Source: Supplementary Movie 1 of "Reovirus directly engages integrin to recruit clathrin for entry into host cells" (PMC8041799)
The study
The authors use atomic force microscopy and confocal imaging to test whether reovirus interacts with β1 integrin, and whether this matters for uptake into cells.

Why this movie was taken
It is the main condition of a live contact assay; other movies show controls. A 400 nm gold nanoparticle coated with T3SA+ reovirus virions (Alexa 647, red) is held on a hollow FluidFM cantilever and pressed with controlled force (500 pN, then 300 pN) onto a live CHO cell expressing JAM-A and transiently expressing mTagBFP2-tagged clathrin light chain (blue protein, displayed green). Cells were freshly seeded on concanavalin A; medium contains 2 mM Mn2+. No blocking agent is described for this movie. Layout, judged from the colours: red channel top left, green channel top right, merge bottom right, bottom left empty. One frame per 1.61 s for about 10 min; playback about 16x real time. No clock or scale bar; the moment of contact is not marked.

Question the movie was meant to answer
Does the clathrin signal change where the virus-coated particle touches the cell, and if so, when and how?

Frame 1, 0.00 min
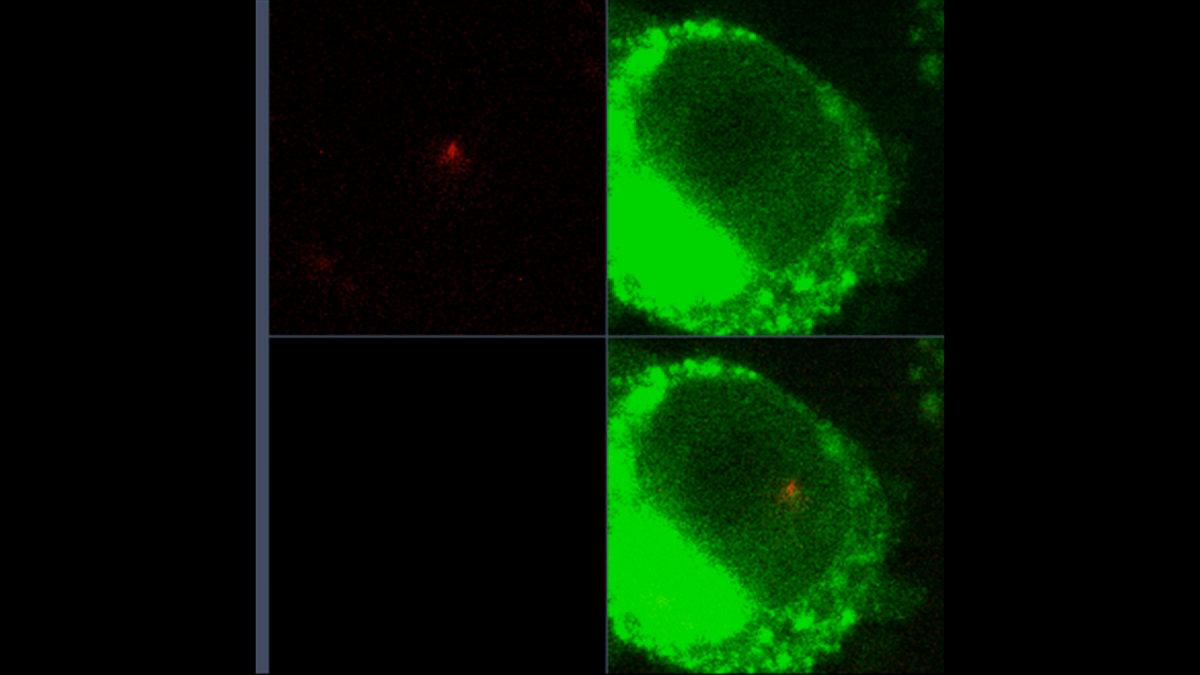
Reovirus first holds onto a cell through its σ1 fibre, which binds JAM-A and, in T3SA+, sialic acid. Earlier work suggests that β1 integrin then drives uptake, with its cytoplasmic tail recruiting adaptors that assemble clathrin into a coat and bend the membrane inward. Here Mn2+ holds integrins in their active, high-affinity state, and the virus-coated particle offers many virions at one chosen site, so the assay asks whether that contact makes the cell gather clathrin. At 400 nm, the particle is larger than most clathrin-coated vesicles, so a response could be a larger or longer-lasting assembly than an ordinary pit.

At the start, the CHO cell keeps its clathrin in its usual pools: bright puncta near the cell edge, probably coated pits, vesicles and endosomes, and a dense mass beside the dark, oval nucleus, probably trans-Golgi and endosomal clathrin raised by overexpression. That mass is saturated, so it cannot report modest changes. The virions form one compact signal that projects over the nuclear area, where clathrin is low and diffuse, with no focus matching them. The cell therefore shows no local clathrin response yet; a single optical plane cannot tell whether the particle already touches the membrane above the nucleus.

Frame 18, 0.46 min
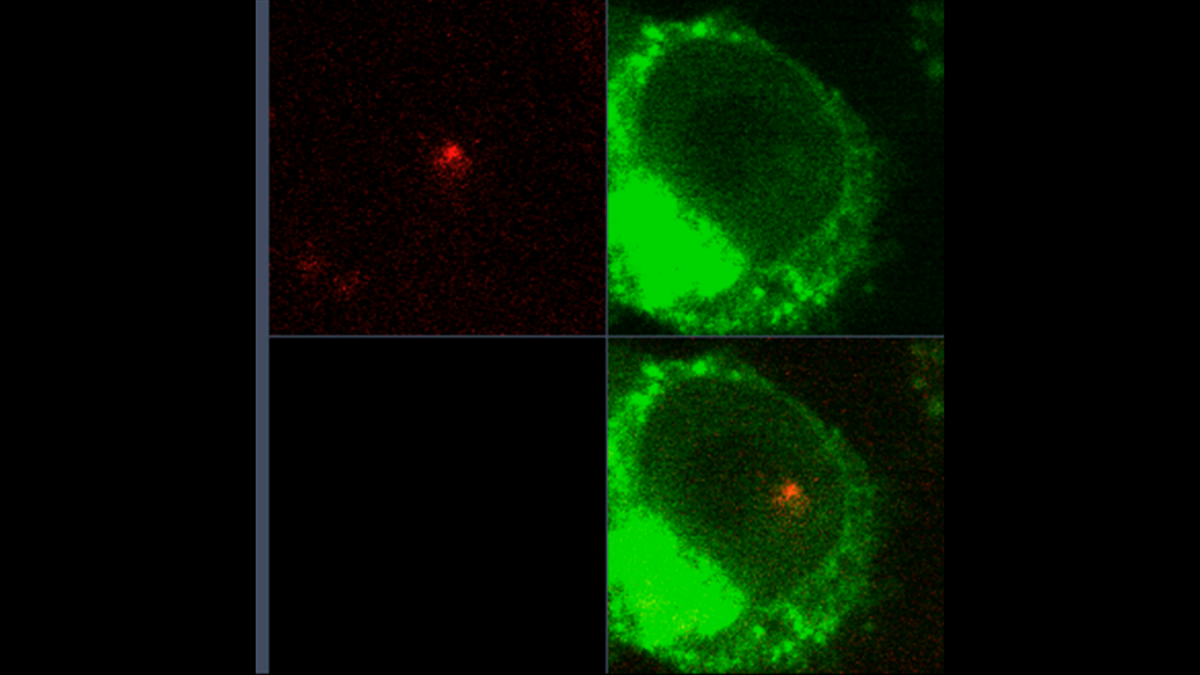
The cell still gathers no clathrin at the virus-coated particle: over these 27 seconds the clathrin projecting around the virions stays diffuse and low, with no focus or ring. If the membrane is already touched, σ1 may be engaging JAM-A and sialic acid, but adaptors have not yet built a coat there that this plane can detect. The virions hold their position, as expected for a particle held on the cantilever. Their signal roughly doubles between about 0.3 and 0.4 min, and so does the background, so this is a detection change rather than more virus.

Elsewhere, the saturated perinuclear mass shrinks, the nuclear haze and the neighbouring cell dim, the faint outer protrusions fade and the peripheral puncta rearrange. A steady loss shared by both cells is what bleaching of the tagged light chain would give. The cell's outline also draws in slightly on the side nearest the particle, so a higher section through this rounded, freshly seeded cell or slight retraction may add to it, with pit turnover and vesicle traffic moving the puncta. None of this is evidence that clathrin is being redistributed toward the virus.

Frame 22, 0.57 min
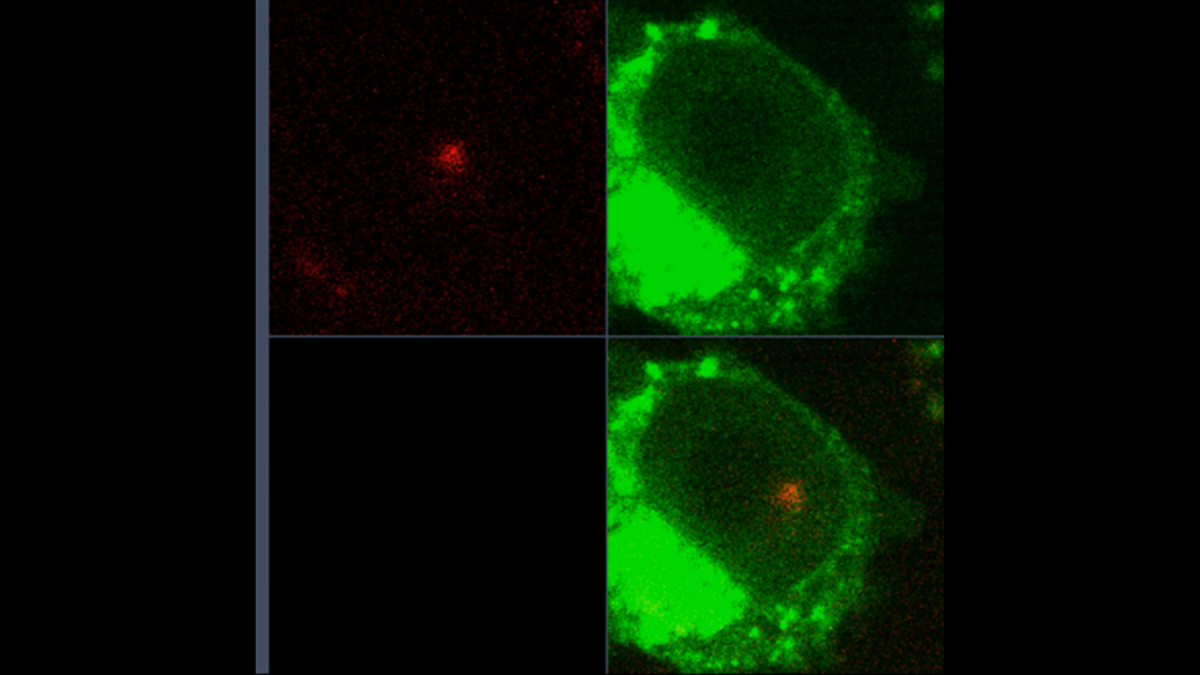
The cell is still not assembling clathrin at the virus-coated particle: the light chain projecting around the virions stays low and diffuse, without a focus or ring. The virions keep their position, but from about 0.54 min their core loses roughly a quarter of its signal. In the same seconds the saturated perinuclear mass, shrinking until then, enlarges slightly, so the optical plane has probably dipped away from the particle toward the deeper clathrin pool; nothing suggests uptake.

At the cell margin nearest the particle, a faint lobe appears at about 0.51 min and extends outward over several seconds. Its diffuse, puncta-free signal suggests cytosolic light chain filling a bleb or ruffle rather than a clathrin coat. It starts just before the virions dim and grows progressively, which favours a real protrusion, although one moving into focus would look similar. Elsewhere, peripheral puncta regroup and one at the far margin grows brighter, as expected from ongoing pit and endosome traffic or from the change of plane; neither change is directed toward the virus.

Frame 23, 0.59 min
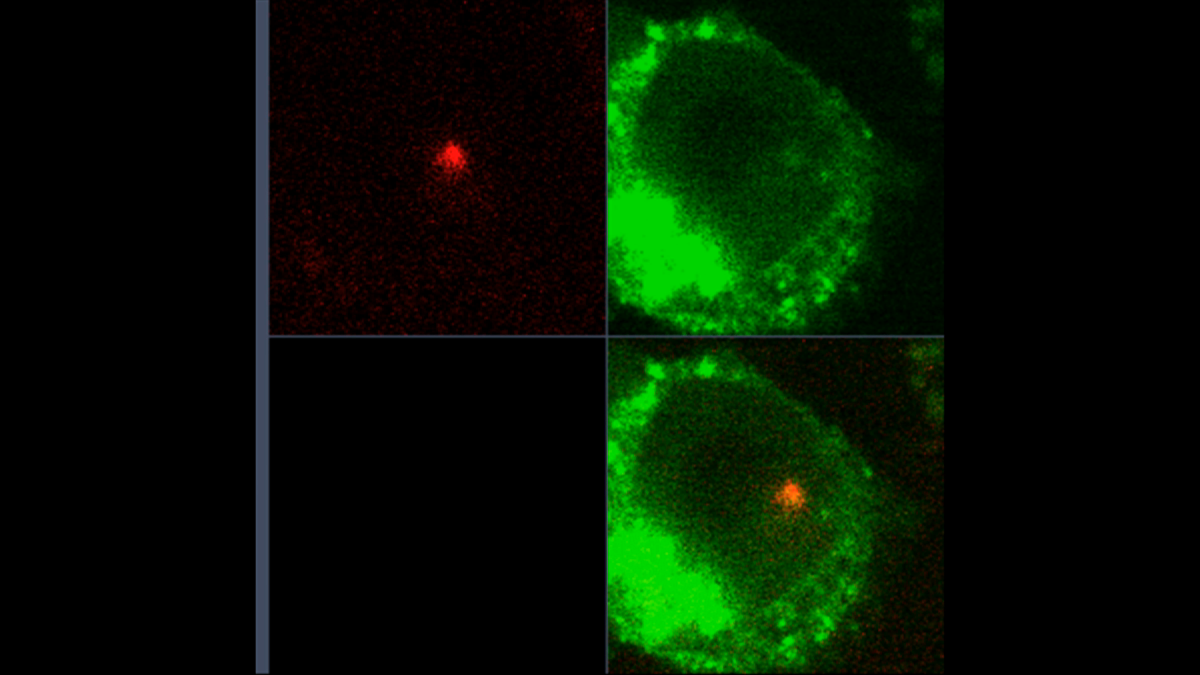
The cell may be showing its first clathrin at the virus-coated particle: a faint, diffuse patch of light chain now lies where the virions project, in an area that was featureless one frame earlier. If it persists, it could be an early coat forming as virion-engaged receptors, possibly β1 integrin, recruit adaptors. For now it is only a hint, because in the same frame the virions become brighter than at any earlier time, so the optical plane may simply have moved closer to the particle and the membrane beneath it.

The rest of the cell favours that reading. Within about 1.6 seconds the perinuclear clathrin mass becomes smaller, the nuclear border softens and new puncta appear in the rim nearest the particle, too much for Golgi or endosome remodelling in that time. Cantilever pressure deforming the cell could contribute. The marginal lobe dims only slightly and survives this change of plane, which supports a bleb or ruffle over a purely focal effect.

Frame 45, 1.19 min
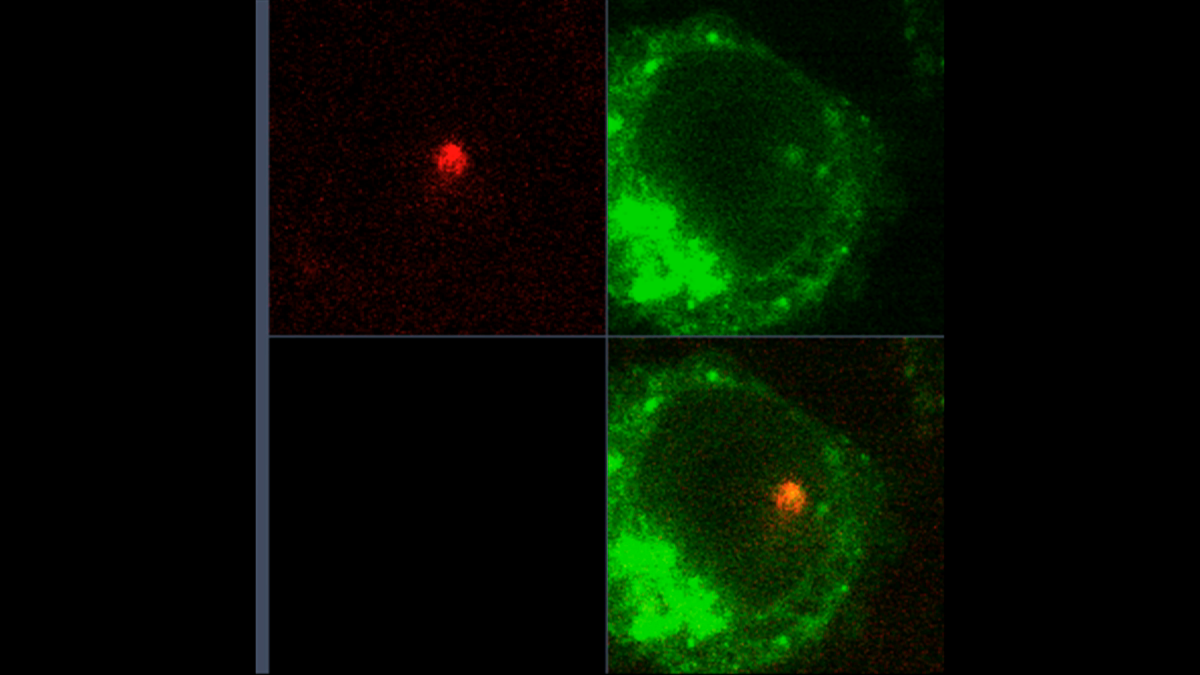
The cell now appears to be building a clathrin assembly at the virus-coated particle. The faint patch first seen at 0.59 min has stayed under the virions for about 36 seconds and gradually tightened into a distinct focus, clearest at 1.19 min. This strengthens the earlier hint: the focus gains contrast while the perinuclear mass shrinks and breaks up and the rim dims, so general brightening cannot explain it. Receptors engaged by the virions, possibly including β1 integrin, are probably recruiting adaptors and clathrin there, although this movie alone cannot identify the receptor. A continuing focal drift toward the contact could still exaggerate the rise.

A separate clathrin punctum between the particle and the nearest rim also becomes sharper. It does not coincide with the virions, so it may be an ordinary pit or endosome. Bright rim puncta that show up near 0.70 min fade within seconds, unlike the focus at the particle. The virions stay in place, so there is no evidence of internalization yet.

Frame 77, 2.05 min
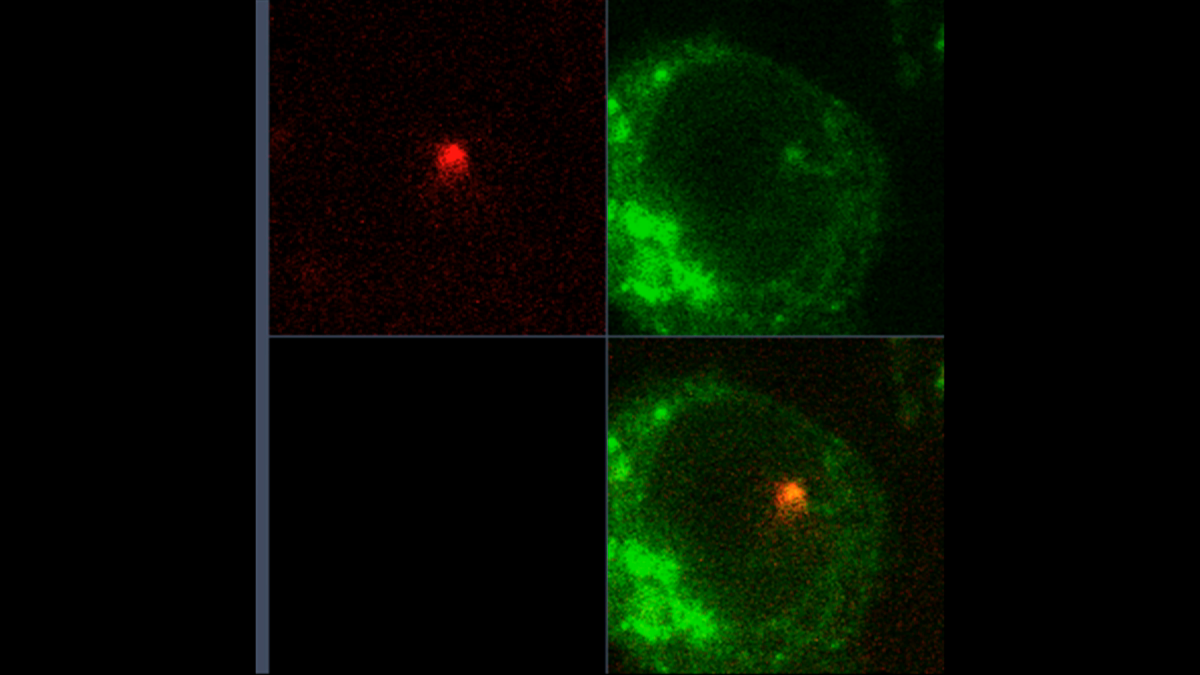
The cell is holding on to its clathrin assembly at the virus-coated particle while its other clathrin pools fade. The focus stays with the virions throughout, fluctuates in sharpness, and at 2.05 min is compact and stands out better. Meanwhile the perinuclear mass dims and breaks into smaller pieces, and most rim puncta near the particle disappear. Bleaching or a focal shift could explain that loss, but bleaching alone would dim the focus too, so new light chain is probably arriving there or the membrane is coming into better focus.

The focus has lasted about 88 seconds, towards the long end for ordinary coated pits in other cells. This would fit a coat stalled on cargo it cannot easily close around, with the particle still held by the cantilever.

The neighbouring punctum has blurred into a faint streak toward the rim, perhaps a turned-over pit or a fold of pressed membrane. The virions barely move, so uptake is still not shown.

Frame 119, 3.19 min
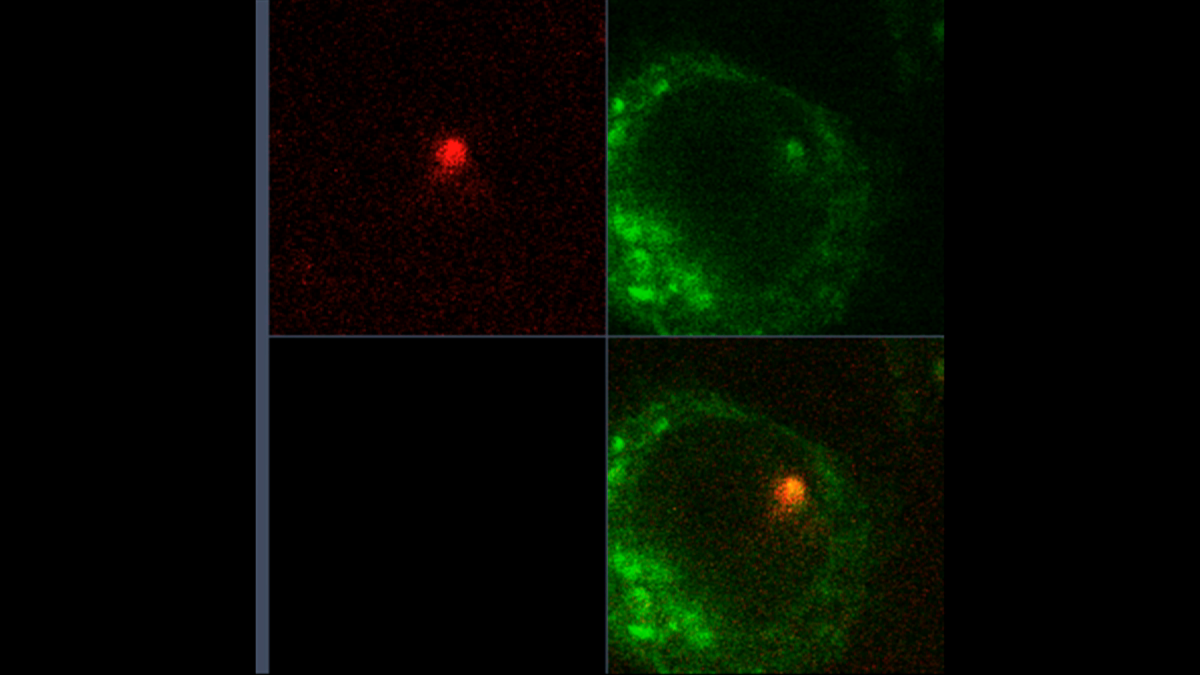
The cell is maintaining the clathrin assembly at the virus-coated particle, now about 2.6 minutes after its first trace, and the focus becomes clearly stronger. The main event comes at about 2.59 min: within one frame the virions brighten and both signals step sideways together, by about 2 to 3% of the nuclear width, while clathrin above the local background rises by more than half. The rest of the cell shows no comparable jump, so the particle itself probably moved, perhaps through a cantilever adjustment that pressed or lifted it into better focus. The clathrin travels with the particle, as a coat on the membrane it holds would, but the step itself is not proof of sudden recruitment. Afterwards the focus keeps gaining slowly, by roughly a tenth, while the virions stay constant, which fits light chain still being added. An ordinary pit would usually have closed and shed its coat by now, so a stalled or repeatedly renewed coat on cargo too large and tethered to be taken in becomes more likely.

The perinuclear pool meanwhile falls below saturation and resolves into separate bodies, probably endosomes and Golgi elements. The neighbouring cell dims too, so bleaching or focal change explains this better than clathrin leaving for the virus. The margin draws inward and flattens beside the particle, which suggests slight retraction or a higher section through the cell. The streak disappears while the focus persists, so it was not a stable part of the assembly. The virions show no clear uptake.

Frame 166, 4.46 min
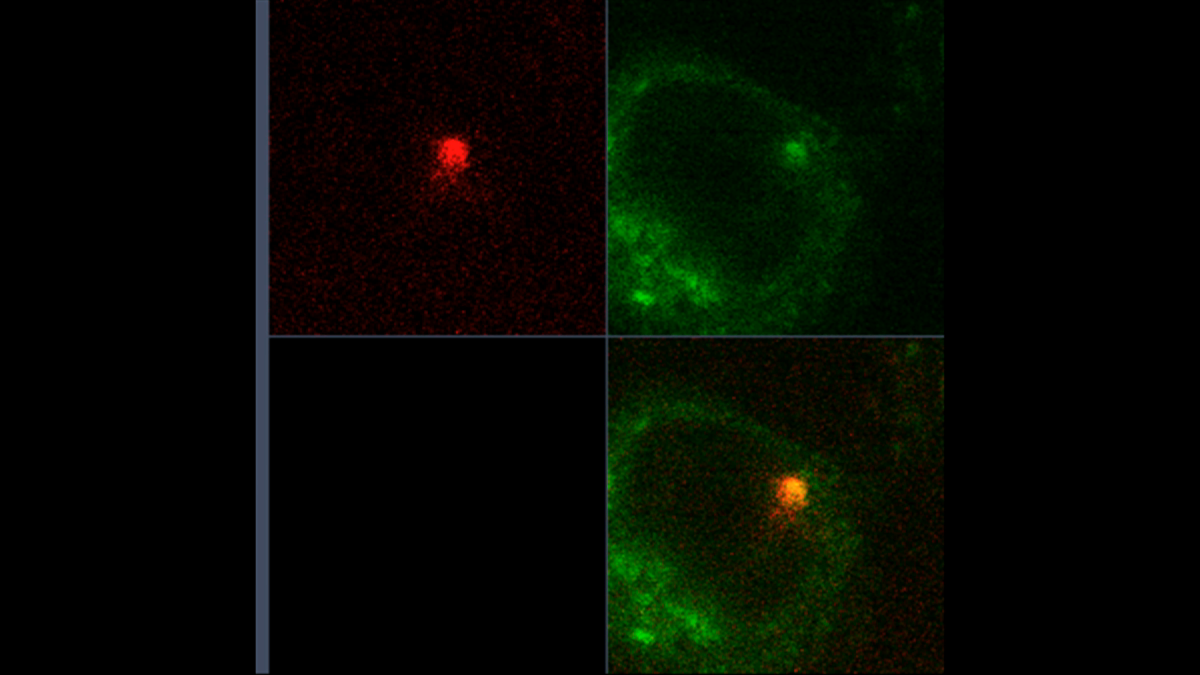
The cell is still keeping, and probably enlarging, the clathrin assembly at the virus-coated particle, about 3.9 minutes after its first trace. The focus strengthens steadily through this interval, gaining about 30% over the neighbouring nuclear background, while the perinuclear bodies dim and the puncta at the far rim fade almost completely. The virions' core gains only about 2%, so a brighter particle does not account for the rise, although that core is close to display saturation and could hide some improvement in focus. Bleaching would have dimmed the focus, and exchange with a bleaching pool would too, so the coat is probably adding light chain on balance.

Between the focus and the nearest margin, a streak of clathrin reappears at about 3.4 min, lies close beside the focus by 4.0 min, then gives way to diffuse signal touching it. Cytoplasm or folded cortex coming into the plane explains this better than coat spreading from the contact, because the margin also draws inward and the dark nuclear profile narrows; it may contribute part of the focus's gain. The virions remain in place, so the coat persists without visible uptake.

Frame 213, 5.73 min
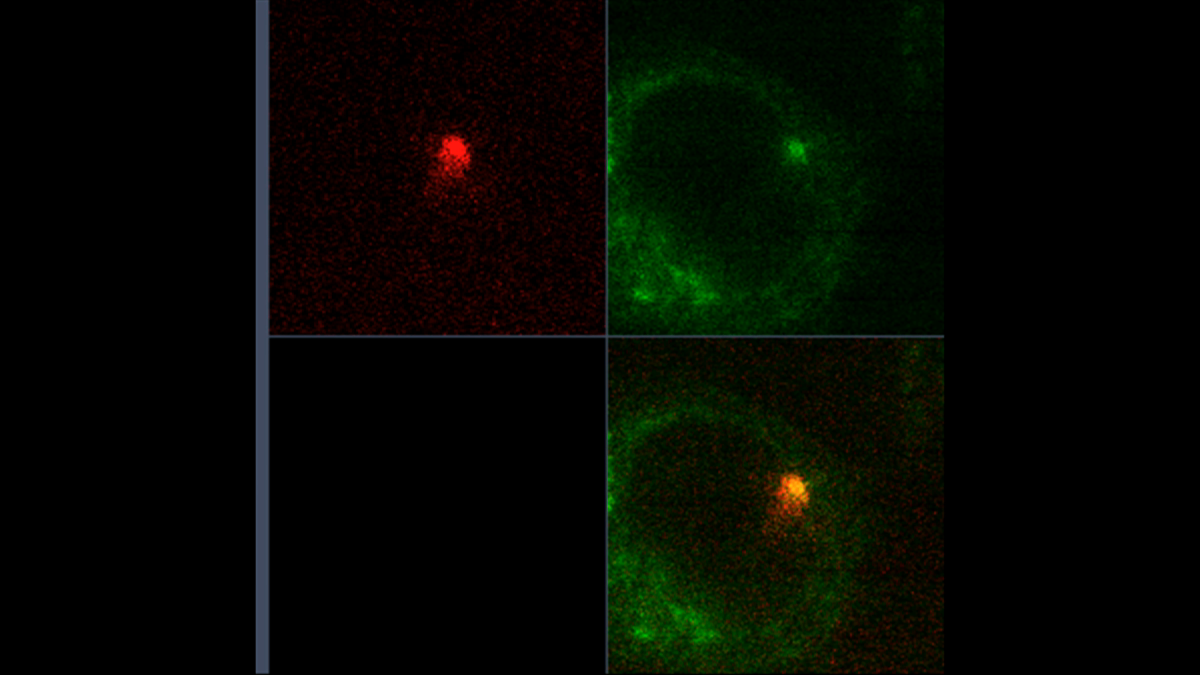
The cell is maintaining the clathrin assembly at the virus-coated particle, now about 5.1 minutes after its first trace, but it is no longer clearly enlarging it. After its rise up to about 4.5 min, the focus holds nearly constant brightness, broad at 4.46 min and somewhat more compact with a brighter core at 5.73 min; that sharpening is within the flicker seen earlier. The coat has probably reached a plateau. In other cells large clathrin plaques also grow to a fluctuating plateau before they are resolved [PMC2731173], but this movie cannot show whether light chain is being exchanged; photobleaching recovery would be needed.

The perinuclear endosomes and Golgi elements keep dimming and blur together. The dark nuclear profile also shrinks and becomes rounder, so the cytoplasm now borders the focus. This suggests a section nearer the top of the nucleus, along with bleaching, rather than clathrin being drained toward the virus. The virions and clathrin still coincide without moving appreciably, so there is no sign of coat release or uptake.

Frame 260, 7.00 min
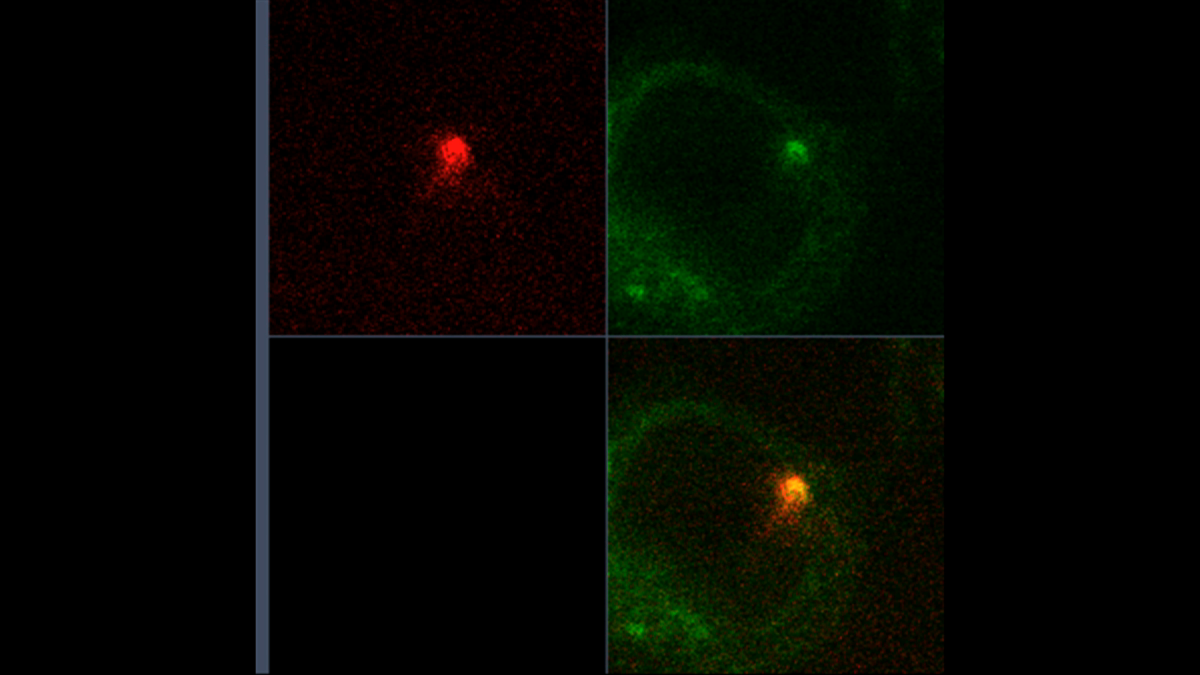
The cell is holding its clathrin assembly at the virus-coated particle at a plateau, about 6.4 minutes after the first trace. The focus stays compact and keeps nearly the same brightness, while the perinuclear endosomes and Golgi elements and the diffuse cytoplasmic light chain dim. Bleaching and focal drift probably explain that general loss. The focus resists it, which mere exchange with a fading pool would not achieve; the coat may be adding just enough fluorescent light chain to offset bleaching, on cargo it cannot enclose.

Clathrin puncta along the cell border opposite the particle, which had returned by 5.73 min, weaken from about 6.4 min and are almost gone by 7.00 min. They may be pits or endosomes turning over, or they may have left the plane or field. The perinuclear bodies also shift slightly away from the particle, but the focus stays with the virions, so it seems anchored to the contact rather than to deeper organelles. Signal from the particle itself would stay too. Against that, the focus gained strength during the first two minutes and again after 2.6 min while the virions held steady, which a fixed leak from the particle would not do.

